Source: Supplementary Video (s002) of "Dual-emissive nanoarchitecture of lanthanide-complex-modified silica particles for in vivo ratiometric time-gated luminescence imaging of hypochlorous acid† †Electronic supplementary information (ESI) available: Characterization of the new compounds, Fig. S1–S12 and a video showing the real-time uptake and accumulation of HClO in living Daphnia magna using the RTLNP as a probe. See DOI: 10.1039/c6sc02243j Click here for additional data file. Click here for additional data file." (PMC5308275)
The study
The authors build a silica nanoparticle probe (RTLNP, about 40 nm) for hypochlorous acid (HClO) and test it in solution, macrophage cells, zebrafish and the water flea Daphnia magna. A europium complex on the surface emits red and is designed to lose its emission on reacting with HClO; a terbium complex in the core emits green and is the internal reference.

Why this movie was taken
To follow HClO in a living animal in real time. Newborn Daphnia (under 48 h old) were loaded with 100 µg/ml RTLNP for 1.5 h, washed, then exposed to 200 µM HClO in culture medium at 26 °C. The paper places the loaded particles in the thoracic appendages and gut. Single panel, true-colour time-gated luminescence (short-lived autofluorescence is rejected), assembled from sequential images. The text discusses the first 30 s of exposure; frame interval, total duration and moment of HClO addition are not given. No clock is printed; the corner label appears to be in pixels, with no physical scale.

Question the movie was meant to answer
Does the probe's luminescence change in colour or brightness during HClO exposure, and if so where in the animal and how quickly?

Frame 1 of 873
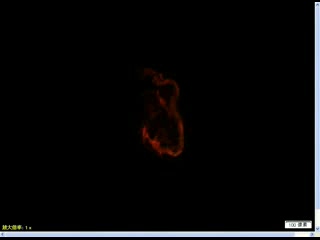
A newborn Daphnia feeds by beating its thoracic appendages, which draw water through the carapace chamber, strain out fine particles and pass them forward to the mouth. Food then travels along a tubular gut that arches through the head, runs along the back and turns ventrally near the postabdomen. D. magna strains particles of roughly 0.4–40 µm, so single 40 nm probe particles should slip through; they probably entered as clumps or with swallowed water, as proposed for other nanoparticles (PMC4131140). They mark the feeding route rather than the whole animal, whose unloaded tissues stay dark.

Here the probe traces a long curved tract consistent with the gut, with a head arch and a posterior bend. A hooked extension beyond the head arch is probably the base of an antenna or the mouth region rather than gut. Signal is stronger and more irregular around the posterior bend and ventral side, probably from packed particles or some clinging to limb setae, the postabdomen or carapace margin. The inner oblique strand could belong to the feeding appendages, but the outline alone cannot settle this.

Europium emission dominates throughout, so most of the surface complex is still intact and little HClO has reacted with it; whether HClO has already been added is unknown. The test is whether oxidation removes europium emission while the core terbium reference persists. Appendages bathed directly by the medium might respond first, with the gut lumen following as HClO enters by swallowing or diffusion. Dimming of both emissions would instead suggest particle loss or movement out of focus.

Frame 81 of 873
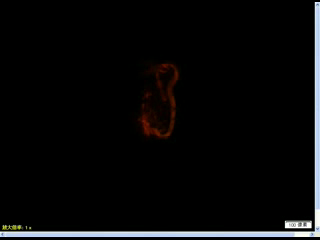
The Daphnia moves while its probe stays in the europium-dominated state, so this interval shows behaviour or displacement but no HClO response. The animal holds nearly the same pose through frame 77, then by frame 81 the whole labelled tract has shifted and appears shorter. The head arch, dorsal gut and ventral deposit move together, as expected if the animal tilted or swam. Daphnia swim by strokes of the second antennae, but no stroke can be made out here, and a disturbance of the medium, perhaps from adding HClO, could also have moved the animal.

In the new view the inner strand lies close to the head arch and alongside the gut. This makes its assignment to feeding appendages less secure.

The dorsal gut is more terbium-weighted than the ventral deposit, with a terbium-to-europium signal ratio near 0.29 against 0.20. The contrast is there from the start and neither value changes clearly, so it is a baseline for later comparison and not a response. Both emissions sink by several percent while the animal is still motionless, which fits mild bleaching better than oxidation, since terbium does not emerge as europium weakens.

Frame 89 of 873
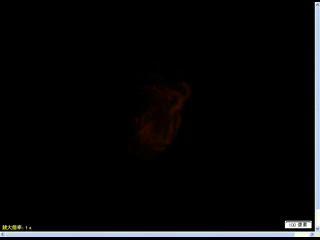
The Daphnia keeps moving, and its probe dims sharply without any shift toward terbium emission, so this is better explained by displacement than by HClO oxidation. The head arch, dorsal gut and ventral deposit first travel together while the body tilts, with the gut still sharply outlined. The whole tract then becomes faint and diffuse within a few frames. Selective loss of surface europium should leave the core terbium reference behind, but the remaining signal is still europium-dominated and both emissions appear to fall together. The animal probably swam or rolled partly out of focus. The doubled dorsal gut fits motion blur or blended frames, not a second labelled organ.

A startle or irritant response to HClO is possible, but so is ordinary swimming or stirred medium. At this low brightness, a small ratio change could be missed. If the animal settles back into focus, recovered europium emission would confirm that little had been oxidised.

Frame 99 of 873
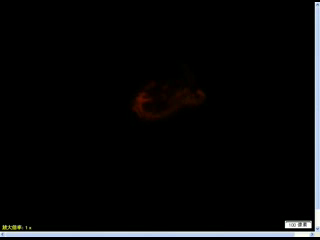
The Daphnia turns its whole body, and its probe still gives no HClO response. The head arch and gut first sharpen into one continuous tube, supporting the idea that the doubled gut was motion blur. The animal then swings rapidly onto a new axis, with arch, gut and posterior deposit moving together.

Europium emission still dominates and is strongest around the posterior bend, where finger-like strands could be particles packed on limb setae or the postabdomen. The head and dorsal gut look duller and slightly more terbium-weighted than these strands, but the difference is the baseline one: the strands keep a terbium-to-europium ratio near 0.20 and the gut stays at or a little below its starting value.

The dorsal gut stays dim even when outlined, at roughly half its starting brightness in both emissions. Equal loss argues against europium quenching and favours depth, viewing angle or movement during exposure. A very faint process standing out from the head is probably a second antenna.

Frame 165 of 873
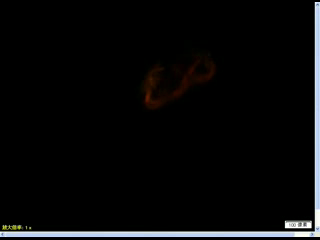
The Daphnia now gives its first plausible sign of HClO reaction, on the strands beside the posterior bend rather than in the gut. The change is gradual. Through about frame 109 these strands keep their starting terbium-to-europium ratio near 0.20, more europium-rich than the gut. The ratio is about 0.24 at frame 121, level with the gut near 0.3 at frames 131–133, and close to 0.39 by frame 161. The dorsal gut stays at about 0.25–0.29, and the posterior bend remains europium-dominated. In the strands europium emission falls by roughly a third while terbium emission holds or rises slightly, the pattern the probe was designed to give. The body rolls and tilts meanwhile, so brightness is only approximate, but tilt or focus should not readily remove europium selectively and the ratio keeps climbing through several poses.

If the strands are thoracic appendages or particles caught on their setae, medium drawn through the carapace chamber would reach them directly. HClO could then oxidise their surface europium complexes, unmasking the core terbium reference. Gut particles are probably shielded by the gut wall and contents until oxidant is swallowed or diffuses inward.

The head arch opens into a loop, so the animal is still changing pose. The faint antenna-like process near the head also remains, too weak for a reliable ratio.

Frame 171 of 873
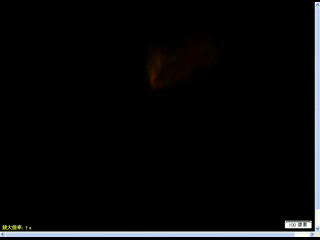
The Daphnia makes a sudden movement, probably a swimming stroke or roll, and the probe shows no new HClO response. The gut and head loop stay sharp and nearly still at first, then the whole tract smears and dims within a frame or so. The posterior bend then partly returns in a shifted position, while the head loop and dorsal gut stay faint and diffuse. That uneven recovery suggests the body has pitched, leaving the tail end nearer the focal plane than the head.

Europium emission reappears at the bend as it regains definition, so the dimming there was largely optical. Oxidative loss of the surface complex would not be expected to reverse this way, and it should spare the terbium reference.

The strands beside the bend still look more terbium-weighted than the bend itself, which modestly supports a real, local probe change on surfaces exposed to the medium. Blur now mixes neighbouring signals, and the gut is too dim to judge its ratio. Whether HClO provoked the movement cannot be told from one jerk, since the animal also moved earlier.

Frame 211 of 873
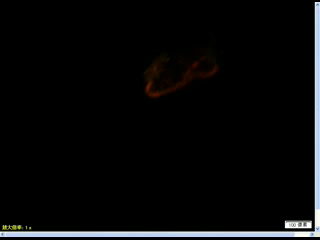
The Daphnia settles after its jerk, and europium emission returns along the head loop and dorsal gut, confirming that their loss was optical and that most gut probe remains unreacted. The strands beside the posterior bend refocus as a fan of fine filaments that is terbium-weighted, with one small europium-rich spot, while the neighbouring gut stays europium-dominated. In this one fixed pose the fan keeps reacting: its europium emission falls by about a tenth between frames 175 and 209 while terbium holds, so the terbium-to-europium ratio rises from about 0.52 to 0.58. The gut barely changes, at 0.28 to 0.29. Movement cannot explain a drift in an animal lying this still, which strengthens the case for continuing local HClO oxidation on surfaces bathed by medium, with the gut lumen still protected.

The filaments look like setae, but I cannot tell whether they belong to thoracic appendages or the postabdomen. They hold nearly still through frame 209. Feeding limbs normally beat several times a second, so beating may have paused, these may not be limbs, or the sampling may hide it. By frame 211 they blur more than the gut, probably from their own movement or a slight tilt. The faint process near the head is probably still the antenna.

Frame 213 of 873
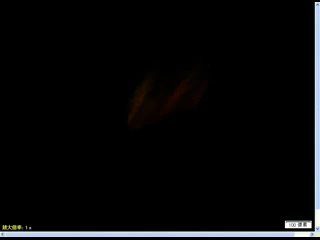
The Daphnia makes another abrupt movement, and the probe gives no new HClO response. Within a frame or so of the settled pose, the head loop, gut and posterior filaments all shift together and smear into parallel streaks, so the whole body is moving during the exposure. Parts lying along the direction of travel, such as the inner strand of the head loop and the filaments beside the bend, stay visible. The dorsal gut lies across it and spreads into a faint haze, so its dimming is better explained by blur than by europium loss.

The shift is toward the animal's dorsal side and tail, if I have read the gut's orientation correctly. An antennal power stroke normally drives Daphnia forward, so this may be recoil, a roll or drift in stirred medium. The filament streak remains more terbium-weighted than the head strand, as before, but blur prevents any finer comparison. The slight filament blur at frame 211 may have been the start of this movement rather than limb beating.

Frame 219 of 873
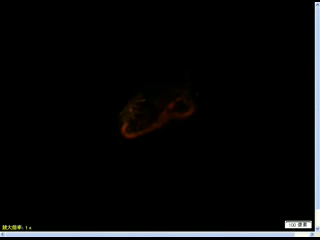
The Daphnia comes to rest after its jerk, and the gut probe recovers its europium-dominated emission within about two frames, so the haze at frame 213 was motion blur and not oxidation. The head loop, gut and posterior bend return in nearly the same arrangement, close to the tailward, dorsal end of the earlier streaks. That makes a rapid whole-body shift more likely than a large roll. A much slower drift in roughly the same direction follows, as expected when water drag brakes a small animal, though slow medium flow could also carry it.

The filament fan beyond the posterior bend remains terbium-weighted around its small europium-rich spot, so the local HClO response persists without clearly spreading. The filaments keep their arrangement while the body drifts, giving no sign of limb beating. Their closeness to the end of the gut keeps postabdominal setae as plausible as thoracic limb setae. The faint process near the head, probably an antenna, also looks terbium-weighted, but is too dim to count as a response.

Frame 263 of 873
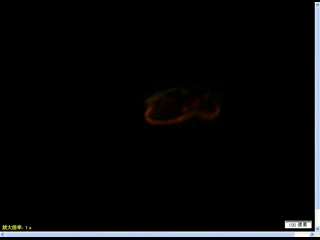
The Daphnia rests through frame 259, then moves abruptly headward and turns by frame 263, while its gut probe stays europium-dominated. The labelled gut keeps nearly the same length, so the turn is mostly in the plane of view. The inner strand of the head loop fades and the loop loses its clear opening, which suggests a slight roll or focus change as well. The headward displacement fits an antennal swimming stroke, but no stroke is visible and moving medium could also carry the animal.

During the rest the HClO response deepens without spreading. The filament fan keeps its shape and shows no limb beating, but its europium emission falls by about a tenth while terbium holds, raising the terbium-to-europium ratio from about 0.56 to 0.63. The gut stays near 0.29–0.30. After the move the filaments merge into a dim terbium-weighted arc along the ventral side. The roll has probably brought the ventral carapace margin, or a row of limb setae, into view. Both surfaces meet the medium, so local europium oxidation remains plausible, but a newly seen surface is not evidence of a newly reacted one.

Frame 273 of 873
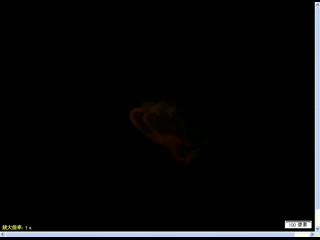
The Daphnia rolls and then swings onto an oblique axis, and its gut probe still gives no clear HClO response. The turn begins slowly, with the head end dipping by frame 265. The gut then breaks up and fades, and by frame 271 the head loop is almost lost. By frame 273 the tract is outlined again on its new axis. Europium emission returns with it, so most of that fading was movement or focus. The gut remains dimmer than at frame 263, but without the terbium gain expected from oxidation.

The filaments beside the posterior bend gather into a compact, terbium-weighted patch while the gut fades, then spread again after the turn. They probably lie at a different depth and were briefly seen end-on, so the patch is not evidence of a new reaction.

The posterior bend now looks doubled, most likely because successive positions were blended; a second labelled strand cannot be excluded. Antennal swimming could drive the turn, but no stroke is visible.

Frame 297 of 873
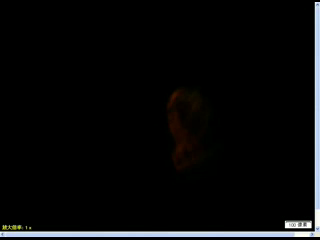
The Daphnia finishes its turn, pauses briefly, then moves again, and its gut probe still shows no HClO response. The body swings progressively onto a new axis up to about frame 289, with head loop, gut and posterior filaments rotating together. At frame 293 the gut sharpens into a single tube with a clearly open head loop, and europium emission recovers along its whole length. Most gut probe is therefore still unreacted, and the dimness at frame 273 was mainly optical. The doubled posterior bend also resolves into one arch, supporting blended positions over a second strand.

The filaments beside that arch stay faint and terbium-weighted while the adjoining gut is strongly europium-dominated. That sharp contrast in one pose again fits local oxidation on surfaces bathed by medium, but shows no spread.

By frame 297 the tract widens and dims again, probably from renewed motion or roll. The faint process near the head, probably an antenna, shows no resolvable stroke, so swimming remains likely but unproven.

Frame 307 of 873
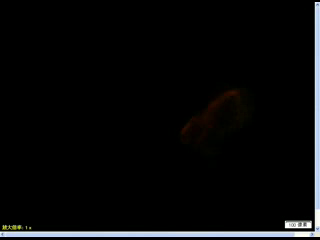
The Daphnia rests briefly and then swings onto an oblique axis, while its gut probe still shows no clear HClO response. As the body settles by frame 300, the gut sharpens into one thin tube and its europium emission recovers, so the dimness at frame 297 was again mostly motion or focus. The inner strand of the head loop is the most europium-rich part. It could be the oesophagus or a digestive caecum, where probe would be sheltered from the medium.

The terbium-weighted signal now forms a broken arc from the posterior bend along the ventral side. This makes thoracic limb setae or the carapace margin more plausible than postabdominal setae alone. By frame 304 the arc has become more diffuse while the gut stays sharp, which could be limb movement or a slight roll, but the signal is too faint to decide.

Between frames 304 and 307 the tail end rotates toward the ventral side and the tract blurs. Both emissions weaken together, so this dimming is not evidence of oxidation.

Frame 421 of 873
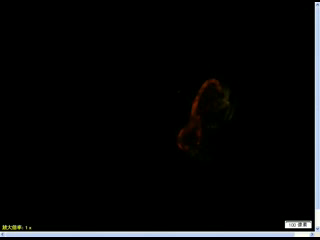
The Daphnia comes to rest, and its probe keeps reacting on the ventral filaments while the gut stays mostly unreacted. By about frame 315 the body has settled on a steeper axis and europium emission has recovered along the head loop and dorsal gut, so the dimming at frame 307 was motion blur. Through frame 421 the animal barely moves, making this a good test for slow HClO entry.

The filaments outside the posterior bend do not spread their signal, but they shift further: europium emission falls by about 14% and terbium emission rises by a similar fraction, so their terbium-to-europium ratio climbs from about 0.67 to 0.88. The gut as a whole changes only from about 0.29 to 0.31, so little HClO seems to reach its lumen. The inner strand of the head loop is still europium-rich, though its ratio creeps up slightly. The filaments show no visible beating, so feeding limbs may be paused or these may be fixed setae. The gut's patchy bands mostly hold their places, with one stretch of the head arch thinning, giving no sign of a travelling peristaltic wave and suggesting unevenly packed probe.

A faint free speck creeps headward past the dorsal side, covering about a tenth of the labelled body length while the body stays still, probably carried by slow flow or sinking.

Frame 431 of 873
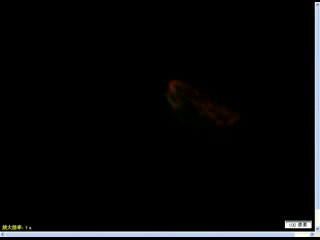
The Daphnia ends its long rest by turning over, and its probe shows no new HClO response. Up to frame 428 it only slides slightly headward, with the outer ventral filaments fading, perhaps from the start of a roll. Within the next three frames the body swings onto a new axis, and its curvature becomes the mirror image of the resting pose, with the ventral filaments on the opposite side of the gut. Turning within the plane of view cannot do this, so the animal has probably rolled to present its other flank. Strokes of the second antennae could drive such a roll, but none is visible.

The filaments beside the posterior bend remain terbium-weighted from this new side while the bend stays europium-dominated. That makes viewing angle a weaker explanation for the contrast and favours local oxidation on surfaces bathed by medium. The gut and head loop look doubled and dim without terbium gain, as expected from motion blur or overlapping depth.

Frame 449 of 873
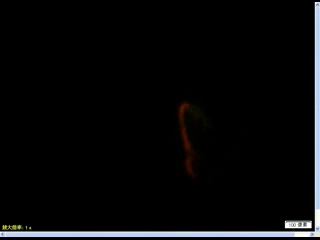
The Daphnia rolls through an edge-on view and swings its head end around, while its gut probe stays europium-dominated and gives no HClO response. Between frames 434 and 440 the curved gut collapses into a nearly straight line, as expected if a tube looping in the body's midplane is viewed from back or belly. By frame 449 its curvature has returned as a mirror image of frame 434, so the animal again shows the flank it presented before frame 431. Whether it went right round or rolled over and back cannot be told. Catching this edge-on phase supports the earlier reading of mirrored poses as rolls. From frame 440 onward the posterior bend stays almost fixed while the head swings. Antennal strokes could drive this, but none is visible, and a snag at the tail or stirred medium could contribute.

The filaments beside the bend reappear terbium-weighted as the flank returns, consistent with local oxidation but showing no spread. A short europium-rich spur leaves the gut near the head; it may be a digestive caecum or the overlapping oesophagus. The faintness at frame 443 shows two blended positions rather than probe loss.

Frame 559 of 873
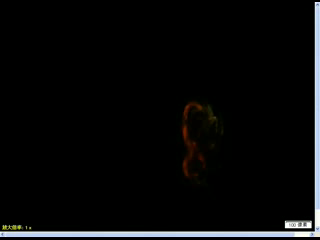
The Daphnia finishes its swing and holds nearly still from frame 467 to 559, and its probe shows only slow further change. As the flank comes back into view, the head loop opens and europium emission recovers along the gut, so the dimness at frame 449 was again mostly pose and motion. The short spur seen then now looks like the start of the head loop's inner strand, viewed obliquely. An intact peritrophic membrane normally keeps ingested material out of the caeca (PMC9850915), so the oesophagus or mouth region is a likelier reading than a digestive caecum, though the outline does not prove it.

The filaments beyond the posterior bend refocus as a terbium-weighted fan with a bright kink, and a separate faint patch lies farther headward on the ventral side. This spread suits thoracic limb setae, but postabdominal setae could form the fan. The filaments hold their arrangement, so no beating is evident, and their terbium-to-europium ratio creeps from about 0.77 to 0.81.

The gut remains europium-dominated, near 0.30, through this long rest, so little HClO seems to reach its lumen. The inner strand begins to behave differently: it loses about a tenth of its europium emission with terbium unchanged, so its ratio edges from about 0.25 to 0.28. The outer arch beside it stays level, so slight oxidation there is possible, though the step is small.

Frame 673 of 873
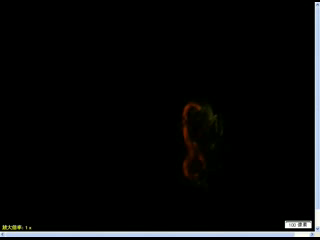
The Daphnia stays almost motionless, and HClO goes on oxidising probe at two places, the ventral filaments and, more weakly, the inner strand of the head loop. Between frames 559 and 673 the filaments lose about 14% of their europium emission while terbium emission stays level, so their terbium-to-europium ratio rises from about 0.81 to 0.95 in the same pose and arrangement. Tilt and particle loss should not spare terbium in this way, so continued slow oxidation of surface europium, with the core reference intact, fits best.

The inner strand, the most europium-rich part of the head earlier, now dims in europium and gains a little terbium, and its ratio goes from about 0.28 to 0.35. The outer arch of the same loop stays near 0.31–0.32, so bleaching or defocus of the whole head is unlikely. If the strand is the mouth region or oesophagus, it would meet swallowed or diffusing medium before the midgut does.

The rest of the gut keeps its europium-dominated emission, so most of the lumen still seems protected. Dark gaps near the posterior bend become a little clearer, perhaps from small shifts in the packed contents or in focus, but no peristaltic wave travels along the gut. The prolonged stillness could be rest or HClO toxicity; the movie cannot distinguish them.

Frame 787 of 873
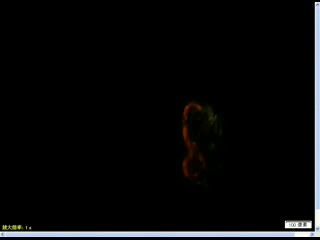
The Daphnia remains still, and the reaction on its ventral filaments slows toward a plateau: their terbium-to-europium ratio rises only from about 0.95 to 0.99 by frame 787, while terbium emission holds. Local HClO may be used up, or most of the accessible europium complexes may already have reacted. The inner strand of the head loop continues to shift, from about 0.35 to 0.40, so HClO is probably still present somewhere along the feeding route.

The gut also serves as a control here. It receives similar illumination, yet from frame 559 to 787 it loses only about 6% of its europium emission against about 16% in the filaments, so general europium photobleaching is unlikely to explain the filaments' state. Oxidation on surfaces bathed by medium still fits better, with the gut contents probably shielded by the gut's lining and by HClO being consumed before it arrives. The dorsal gut's ratio does edge upward, to about 0.30, too little to call a response.

The gut's bright and dark stretches hold their places, so no transport of its contents is evident. The filaments show no beating either, which leaves rest and toxic immobilisation equally open.

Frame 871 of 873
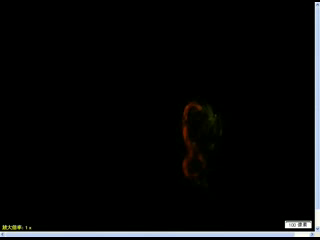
The Daphnia ends the movie in the same resting state, and its probe keeps the regional split: the ventral filaments stay terbium-weighted, with a terbium-to-europium ratio near 1.0 that has almost stopped rising, while the midgut stays europium-dominated at about 0.3. The inner strand of the head loop looks fainter and more broken, and it has become more terbium-weighted, reaching about 0.43 from 0.25 when this rest began. It has lost about a third of its europium emission and gained slightly in terbium, while the outer arch beside it is unchanged. Focus shift or bleaching would not single out this strand, so HClO has probably reached it too, though I would not claim that it has reached the midgut lumen.

Over the whole movie, the clearest HClO response is europium loss on filaments probably bathed by the medium. It began between about frames 109 and 131 and advanced through each later rest until it levelled off late in the movie. Without the time of HClO addition or the frame interval, its true speed cannot be stated. Most gut probe still emits europium light, probably because the gut wall and contents limit or consume the oxidant. The filaments still show no beating and the gut contents no transport, so whether the animal is resting or immobilised by HClO remains open.

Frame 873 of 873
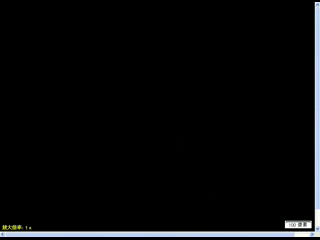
The Daphnia gives no readable probe signal after frame 871, and this is almost certainly the end of excitation or recording, not a response to HClO. Europium emission from the gut and terbium emission from the ventral filaments vanish together by frame 872 and stay absent at frame 873. HClO should remove the surface europium emission, starting where it arrives, and leave the core terbium reference glowing. The loss is also too complete for the animal's earlier movements, which left a smear or haze of probe. An abrupt exit from view cannot be strictly excluded, but no start of movement is visible.

Frame 871 is therefore the last usable state, with terbium-weighted ventral filaments beside a europium-dominated gut. The blackout does not change that reading: HClO probably reacted with probe on surfaces bathed by the medium, while most gut probe remained unreacted. It also says nothing about whether the animal survived.

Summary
A filter-feeding newborn Daphnia probably took up the probe with its feeding current and swallowed water, so particles mark the gut and ventral filaments, most likely thoracic limb setae. HClO should remove surface europium emission and leave the core terbium reference. At frame 1 europium dominates everywhere, and the ventral strands are more europium-rich than the gut. The animal then moves: dimming at frames 89, 171 and 213 is mostly displacement, because both emissions fall together and gut europium largely returns when it settles (frames 211 and 219). Between about frames 109 and 131 the ventral filaments begin to shift toward terbium, and they continue through turns, rolls (frames 431–449) and each later rest. From about frame 467 the animal lies nearly still. The filaments lose more europium, then level off after about frame 740, while the inner strand of the head loop shifts more slowly. The midgut stays europium-dominated to frame 871. Both emissions vanish by frame 872, almost certainly because recording or excitation ended. Real times are unknown.

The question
The movie answers this partly. The probe changes its emission ratio on the ventral filaments, gradually rather than at one step. Their terbium-to-europium signal ratio is about 0.20 through frame 109, level with the gut near 0.3 at frame 131, about 0.39 at frame 161, 0.6 at frame 259, 0.9 at frame 421 and 1.0 at the end. Values from different poses are only roughly comparable, but within single still poses (frames 175–209, 219–259, 315–421, 469–787) europium falls by 10–17% while terbium holds or rises slightly, as the probe design predicts. The inner strand of the head loop follows, from 0.25 at frame 467 to 0.43 at frame 871. The gut as a whole stays near 0.3. Speed is known only in frames, because neither HClO addition nor frame interval is given. There is no unexposed control, so HClO is the probable cause rather than a proven one.

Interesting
First, the gut keeps its europium emission while nearby filaments lose theirs. The gut lining and contents may block or consume HClO, or the animal may stop swallowing. I am sure of the contrast, less of the cause. Dissected, loaded guts could be exposed directly, and a tracer added with HClO would report swallowing.

Second, bouts of movement alternate with rests until about frame 463, then the animal stays nearly still, with no visible limb beating or gut transport. This could be irritation followed by toxic immobilisation, or ordinary rest, since it also lay still from frames 1 to 77 and 315 to 425. Bright-field recording of heart and limb beats, with vehicle controls and washout, would separate these.

Third, the inner strand of the head loop loses about a third of its europium emission late in the movie while the arch beside it does not change. If it is the mouth region or oesophagus, this could be HClO entering by the feeding route. A digestive caecum is less likely, because the peritrophic membrane normally keeps ingested material out of the caeca (PMC9850915). I am fairly confident of the shift, not of the structure. Optical sectioning of loaded animals would show which it is.

